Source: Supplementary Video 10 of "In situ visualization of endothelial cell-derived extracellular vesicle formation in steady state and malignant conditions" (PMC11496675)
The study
The authors use live imaging and flow cytometry in mice, zebrafish and human blood to ask whether, how and when the endothelial cells lining blood vessels release large extracellular vesicles (membrane-bound particles of about 1 µm or more).

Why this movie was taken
It is part of the zebrafish work, done alongside the mouse imaging. A living, tricaine-anaesthetised Tg(kdrl:mCherry) embryo, about 72 h post fertilization, is mounted in agarose; PTU was used to block pigment. No drug treatment is mentioned for this movie. mCherry (red in the frames) marks endothelial cells, so it outlines the vessels; other tissues are unlabelled. Confocal z stacks (4 µm steps) were taken about every 5 min. The file is described as a maximum intensity projection and a 3D render; the first and last frames are surface renders in a box with a grid, seen from slightly different views. Individual vessels are not labelled. The clock (h:min:s) runs from 0:00:00 to 5:38:20. Scale bar 70 µm in those frames.

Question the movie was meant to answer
What happens to the kdrl-mCherry signal in and around the vessels over these hours, and is any of it separate from the vessel walls?

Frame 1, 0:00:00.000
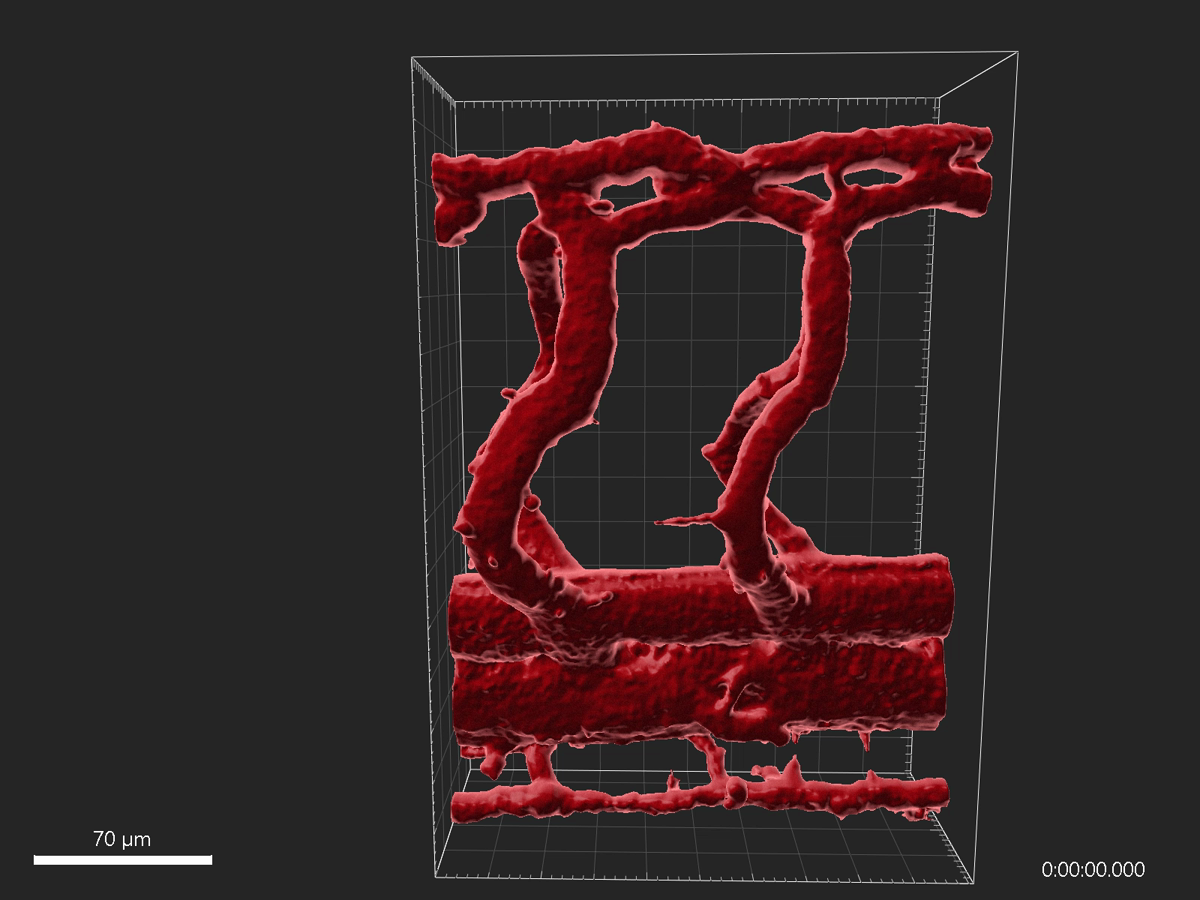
This is the trunk circulation of a 3-day-old zebrafish, seen through its endothelial lining, the only tissue carrying kdrl-driven mCherry. From their positions, the two wide parallel tubes are the dorsal aorta and, ventral to it, the posterior cardinal vein. Intersegmental vessels climb from this axial pair, with left and right partners visible at two segments, and join the dorsal longitudinal anastomotic vessels, which already form a bridged, ladder-like network. The thin ventral vessel with short connecting branches is probably part of the gut vasculature. Blood normally leaves the aorta through arterial intersegmental vessels and returns through venous ones, but flow is invisible here because blood is unlabelled.

The experiment asks whether endothelial cells in intact vessels release large pieces of themselves, which would appear as mCherry bodies separate from the wall.

At the start the network is continuous, yet its surface is not quiet. One intersegmental vessel extends a tapering process about 25 µm long, probably a filopodium or fine sprout, and the ventral vessels carry short spikes. Rounded knobs of roughly 5 µm sit on the intersegmental walls; they could be blebs, retracting protrusions or forming vesicles. None is clearly detached, and 4 µm z steps could hide a narrow gap or neck.

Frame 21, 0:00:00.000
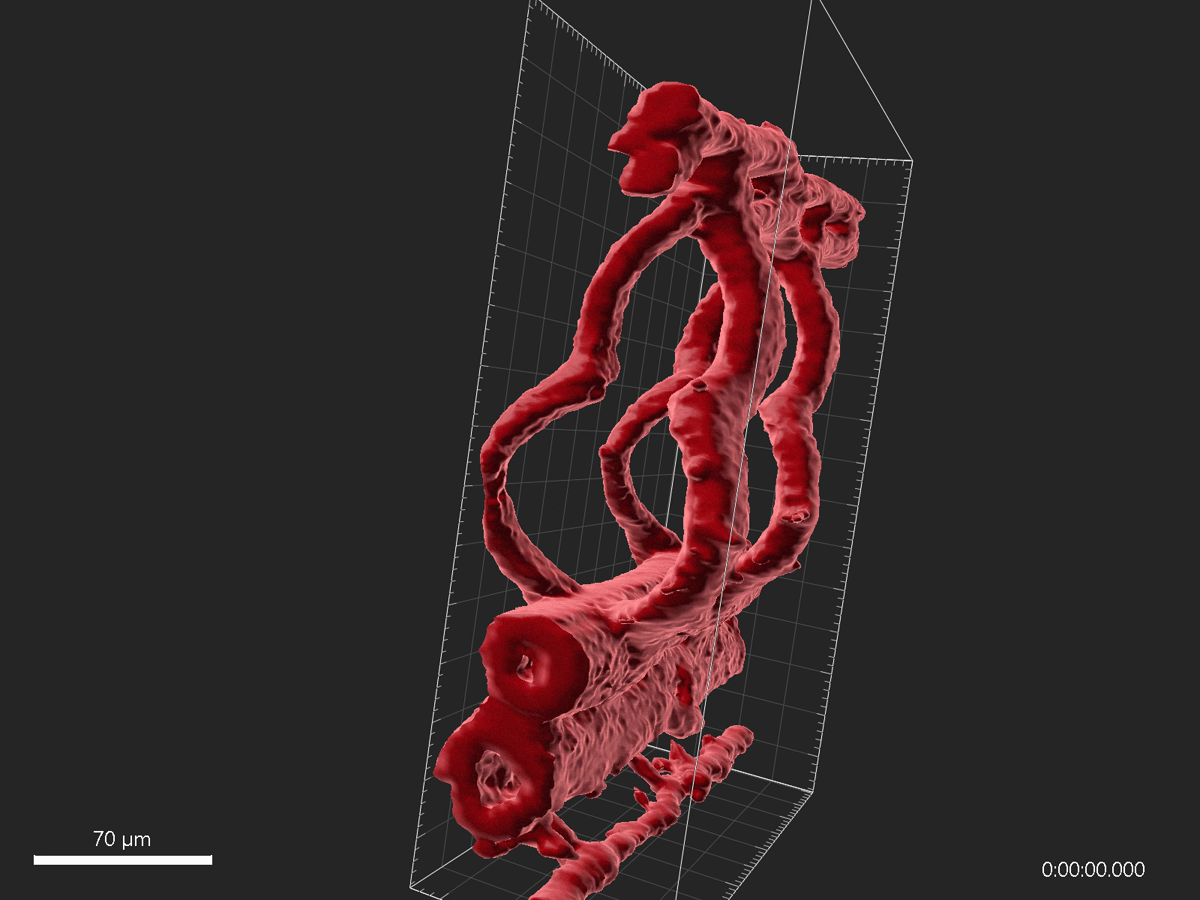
No time has passed: the clock still reads zero and only the viewpoint has turned, so the endothelium has not changed. Seen nearly end-on, the aorta and the larger vein beneath it are hollow, each a ring of mCherry-positive endothelium around an unlabelled lumen. Axial blur thickens these walls, so the true lumens are probably wider, and the ragged signal inside the vein cannot be read as released material.

The turn confirms paired left and right intersegmental vessels, arching apart and converging on the dorsal anastomosis. The thinner vessels on the far side appear to meet the dorsal aortic wall, while the thicker near ones run down the aorta's flank toward the vein. That suggests arterial and venous identities respectively, though blood flow would be needed to settle it.

The small knobs stay against the intersegmental walls as the angle changes, which favours attached blebs or protrusions. One rounder body has only narrow apparent contact, so a thin neck or gap remains possible.

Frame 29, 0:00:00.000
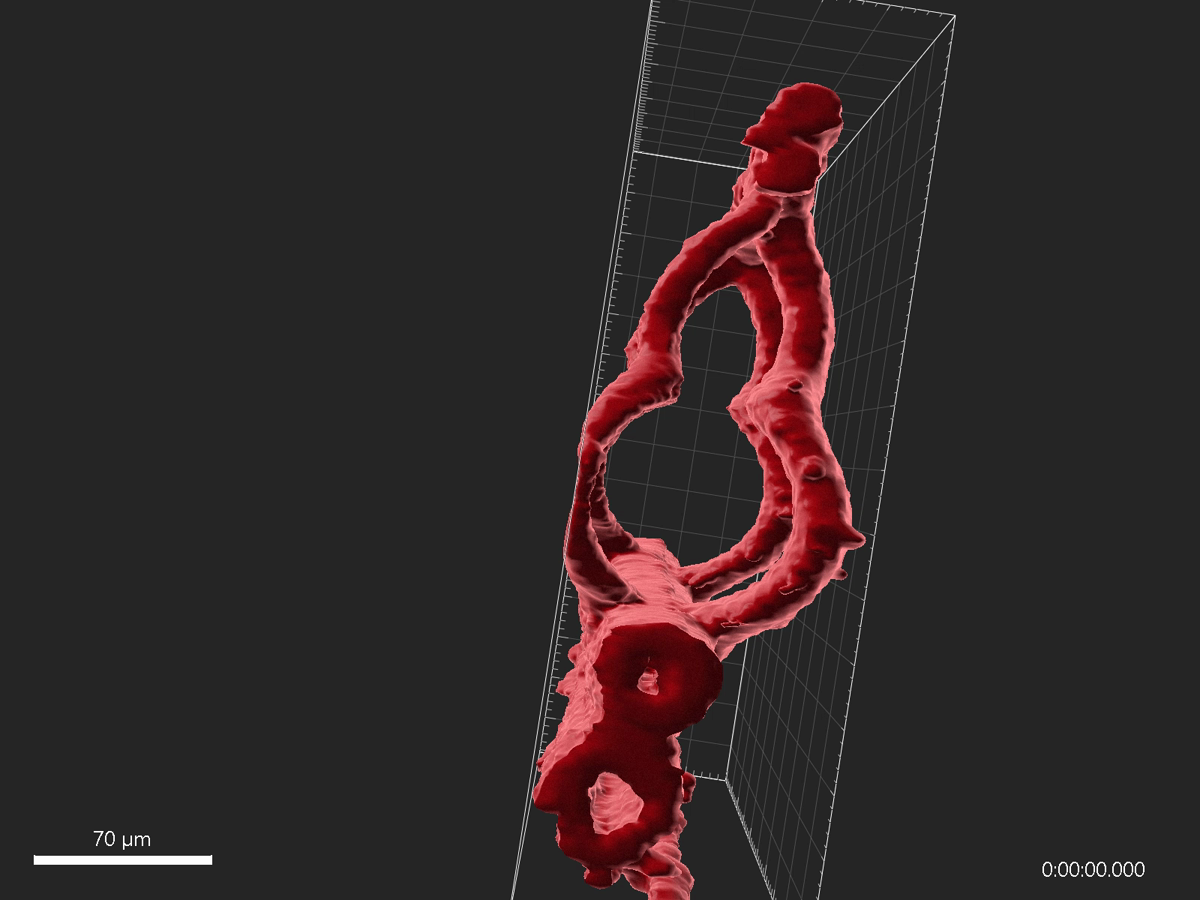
The embryo is still at time zero and only the viewpoint has rotated, so the endothelium has not visibly changed. Looking along the trunk, the left and right intersegmental vessels bow apart, pinch inward, then bow again before meeting dorsally. They probably wrap the unlabelled notochord below and neural tube above, running between these and the flanking muscle.

The vein's lumen now looks more open, supporting the reading that its ragged interior is mostly the inner wall seen obliquely. The near-side intersegmental vessel appears to meet the aorta's dorsolateral shoulder, with no clear continuation to the vein from this angle, so my earlier suggestion that the near vessels are venous is weaker.

That vessel's endothelium also bears a short, pointed projection on its lateral side, continuous with the wall. A small rounded body just ventral to it keeps its place beside the same vessel through the turn. It may be a bleb on a narrow neck or a vesicle resting nearby; one time point cannot show release.

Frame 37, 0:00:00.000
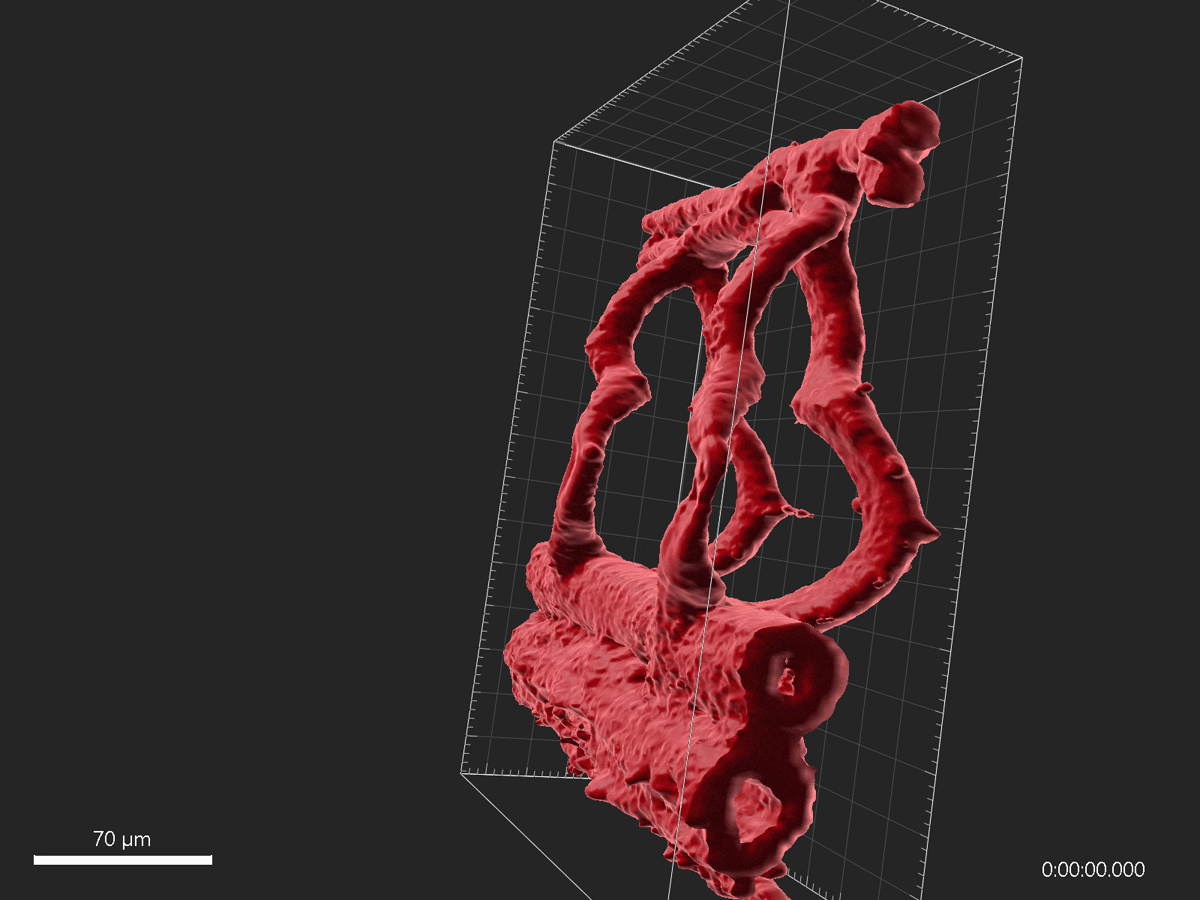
The clock still reads zero and only the viewpoint has swung toward the trunk's flank, so the endothelium has not visibly changed. The new angle does show how the intersegmental vessels differ. The two on the newly exposed side join the aorta's dorsolateral wall. One of them narrows and looks uneven just above its base, where its lumen may be thin or partly collapsed; dim mCherry in a thin wall could look the same. Ragged signal continues from that base down the aortic flank, so a connection to the vein, and venous identity, remains possible.

On the opposite side, an intersegmental vessel sends a slender, beaded process into the space beside it, probably the filopodium or fine sprout noted earlier. The beads could be local swellings from which fragments might detach, or a thin, dim process broken up by surface thresholding. The small body ventral to the pointed projection now overlaps the vessel wall, which fits contact or close apposition but does not show a neck.

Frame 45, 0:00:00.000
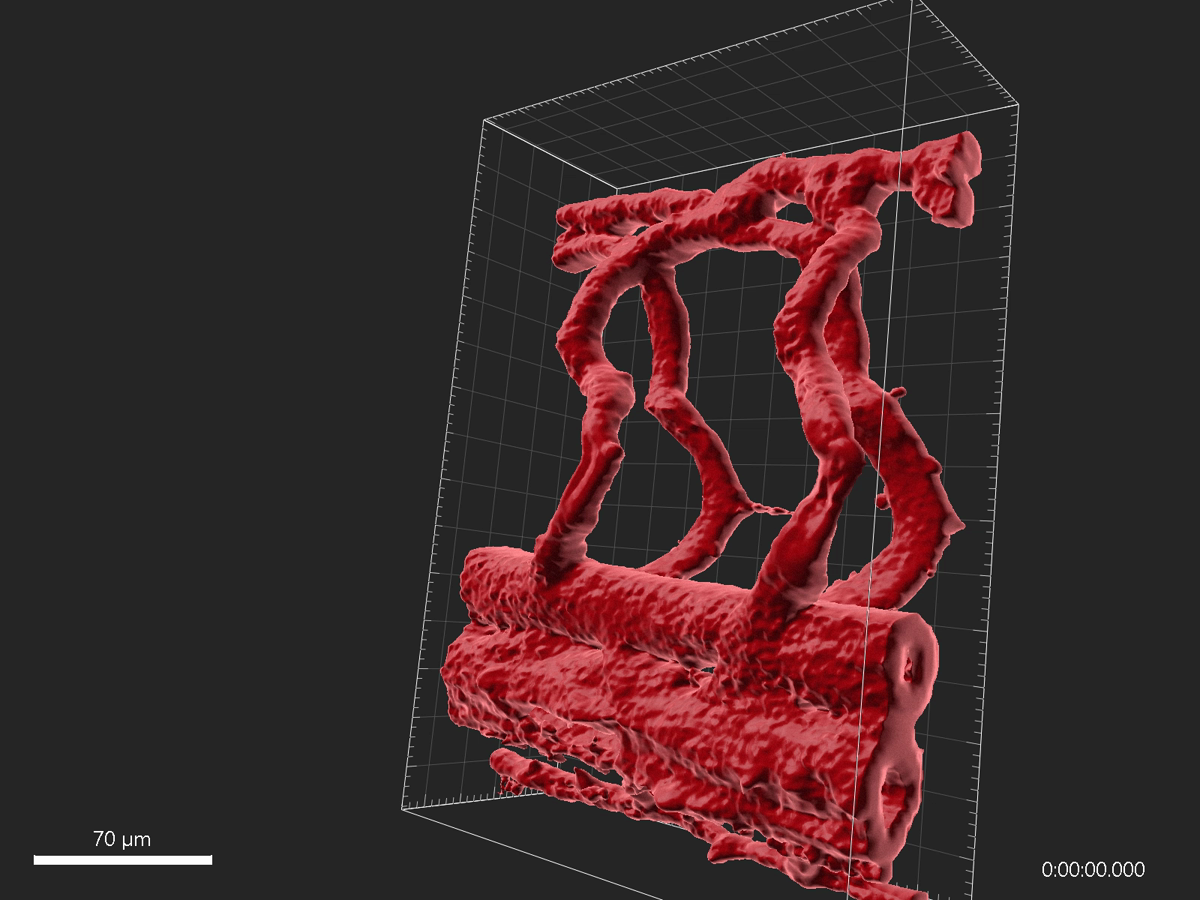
The embryo is still at time zero and the endothelium has not changed; only the viewpoint has turned further toward the flank. The turn helps with vessel identity: the near intersegmental vessel's base continues as a ragged ridge down the aorta's side to the vein, beside a small gap between the two large vessels. That strengthens the case for a venous connection, although axial blur could bridge closely apposed walls. The apparent narrowing above this base now looks broader and grooved, so the vessel is probably flattened or dented there, and my suggestion of partial collapse is weaker.

On the opposite side, the beaded process remains rooted in the intersegmental wall by a tapered base, as expected of a filopodium or fine sprout. Another intersegmental vessel carries a knob on what looks like a short stalk, favouring an attached protrusion. The small round body lower on that vessel still lies against its edge, its attachment unresolved.

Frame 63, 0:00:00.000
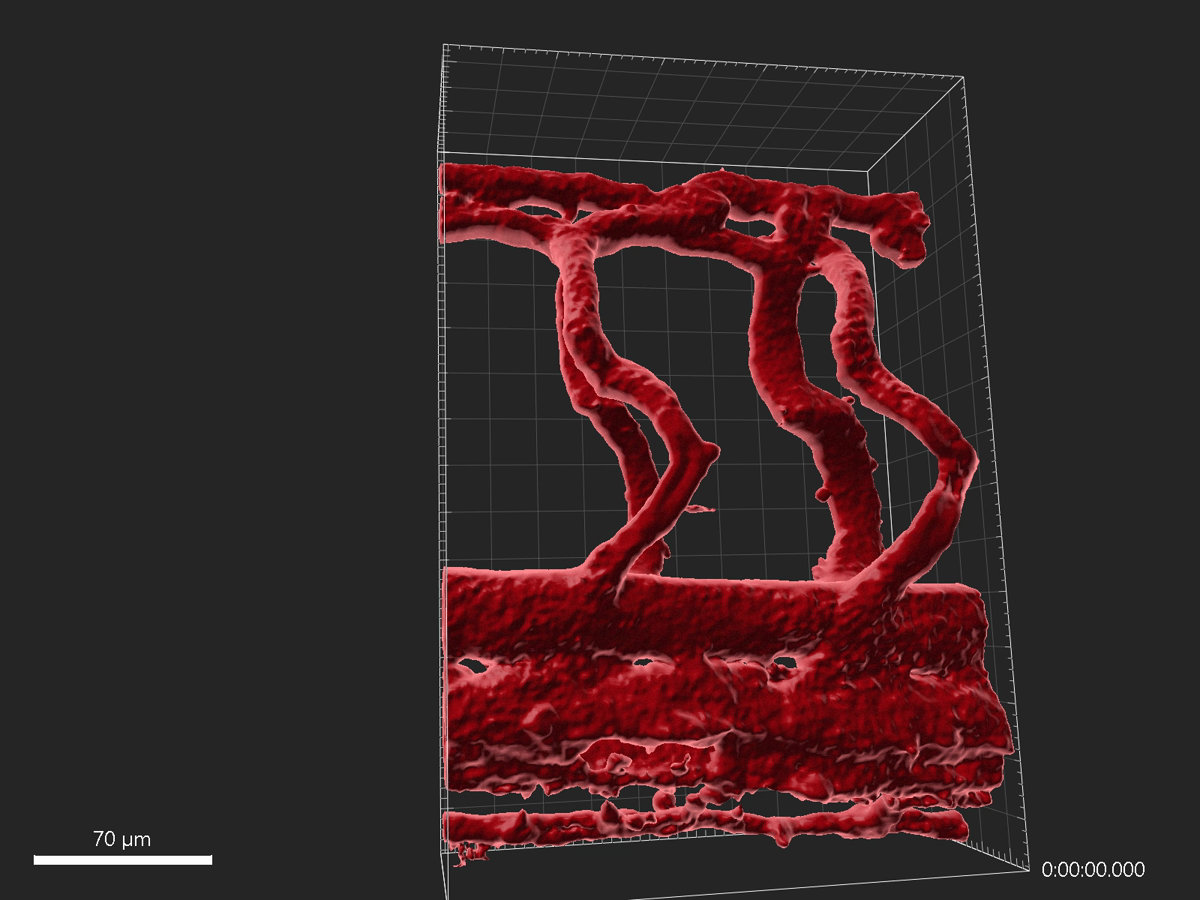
The endothelium is still at time zero, now seen from the flank, so no vessel has changed and nothing has been released. The side view shows the intersegmental vessels bending in the same direction partway up, as expected if they follow the chevron-shaped boundaries between muscle segments. The apex of these chevrons normally points toward the head, which probably lies in the direction of the bends.

The aorta and vein are pressed together apart from a few slit-like gaps. One near intersegmental vessel meets the aorta's upper flank, which fits an arterial origin. Its neighbour's base spreads down toward the vein beside the largest gap, keeping a venous link plausible.

The rounded body on a far-side vessel now stands out in profile touching the wall, favouring an attached bleb over a free vesicle. The beaded process only looks like a detached fragment because the nearer vessel hides its root, which was visible earlier in the turn.

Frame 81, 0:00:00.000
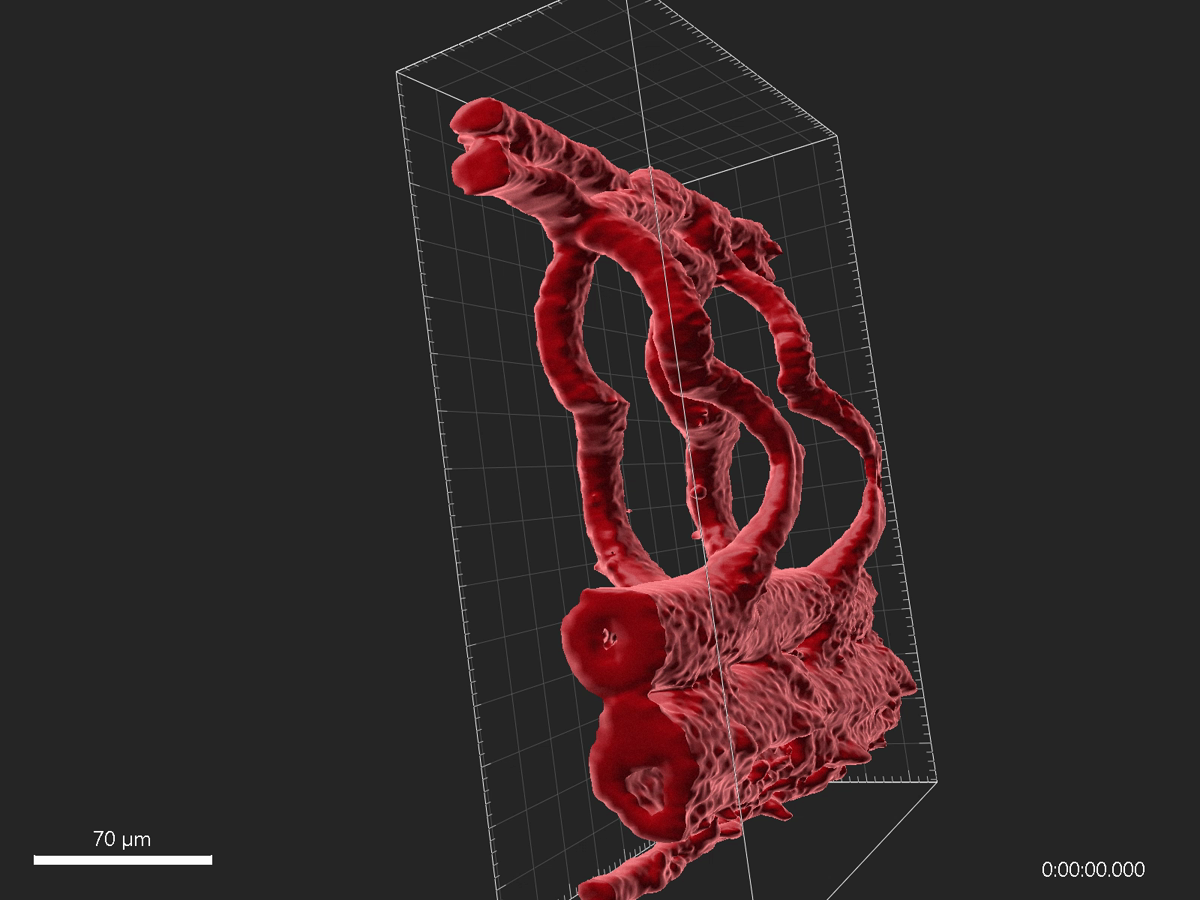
The embryo is still at time zero, and the view has only swung back toward end-on from the flank, so the endothelium has neither changed nor released anything.

The turn shows the direction of the beaded process. It shrinks to a dot beside its vessel when seen along the trunk, so it runs roughly lengthwise into the space toward the next intersegmental vessel. That suits a filopodium probing the intersegmental tissue, though one frame cannot exclude a trailing remnant. The rounded body now faces us as a ring over its vessel's wall, consistent with a bleb or vesicle, with its contact hidden.

The near intersegmental vessel is ribbon-thin at its most lateral bend, where it seems to meet the limit of the imaged volume. My reading of flattening or collapse there is therefore doubtful, since the stack may simply cut through the wall. The aorta's thick wall and tiny lumen are likewise probably blur, because endothelium is very thin.

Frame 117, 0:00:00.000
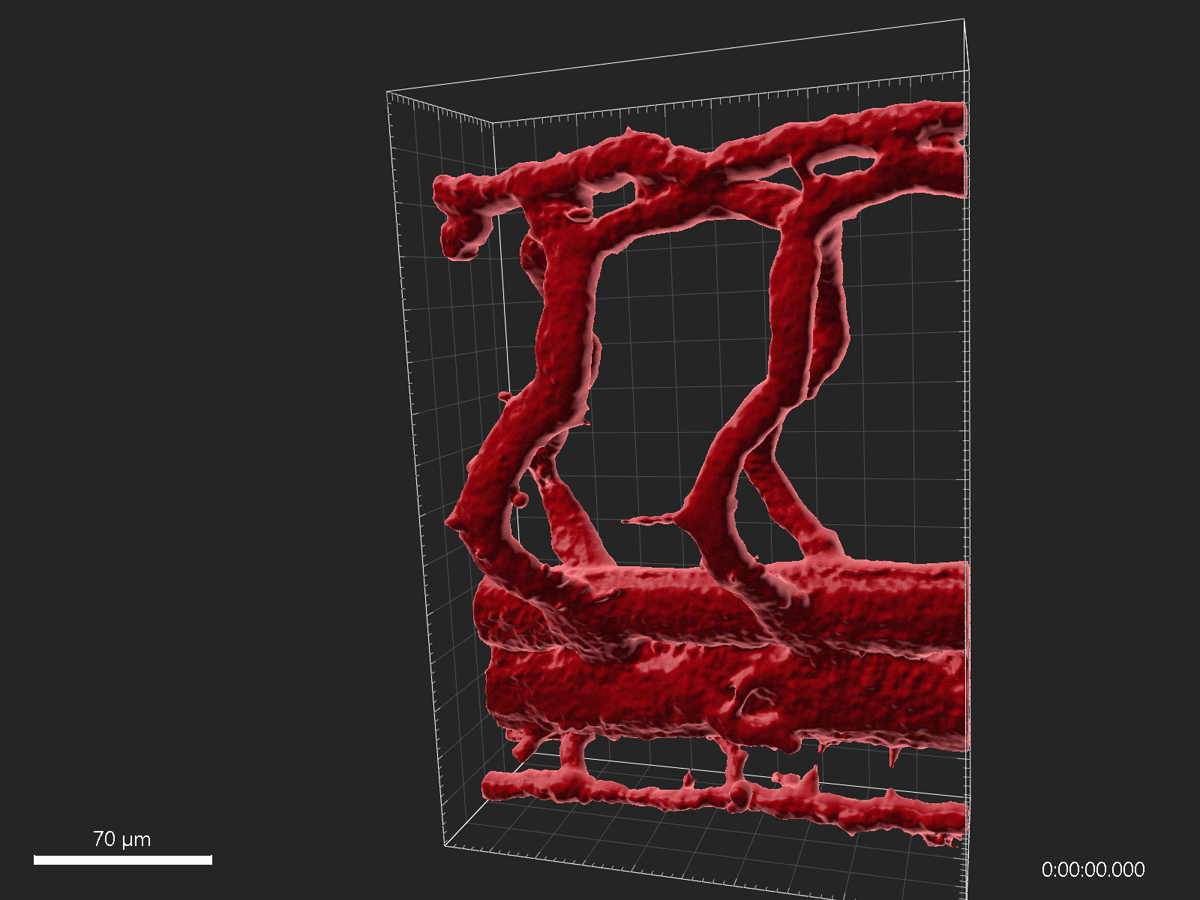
The embryo is still at time zero: the view has swung through end-on to the opposite flank, so the endothelium has neither moved nor shed anything.

This side clarifies where the vessels protrude. The beaded process rises from a broad, tapered base at the bend of one near intersegmental vessel. Its neighbour bears a shorter spike at the matching bend; the end-on views show that this one points mainly outward toward the flank, so the two need not be the same kind of protrusion. Those bends probably mark the horizontal myoseptum, where parachordal lymphatic precursors settle before migrating on in other zebrafish studies (PMC9042226). The process could therefore be a guided sprout or a remnant connection there, rather than a random filopodium.

Both near vessels trail down the aortic flank toward the vein while their opposite partners meet the aorta's dorsal side, which keeps venous links plausible, subject to axial blur. The small rounded body sits in the concave side of the neighbour's bend on narrow apparent contact, still best read as a bleb. A ring-like pit in the vein's flank may be a branch opening or small loop.

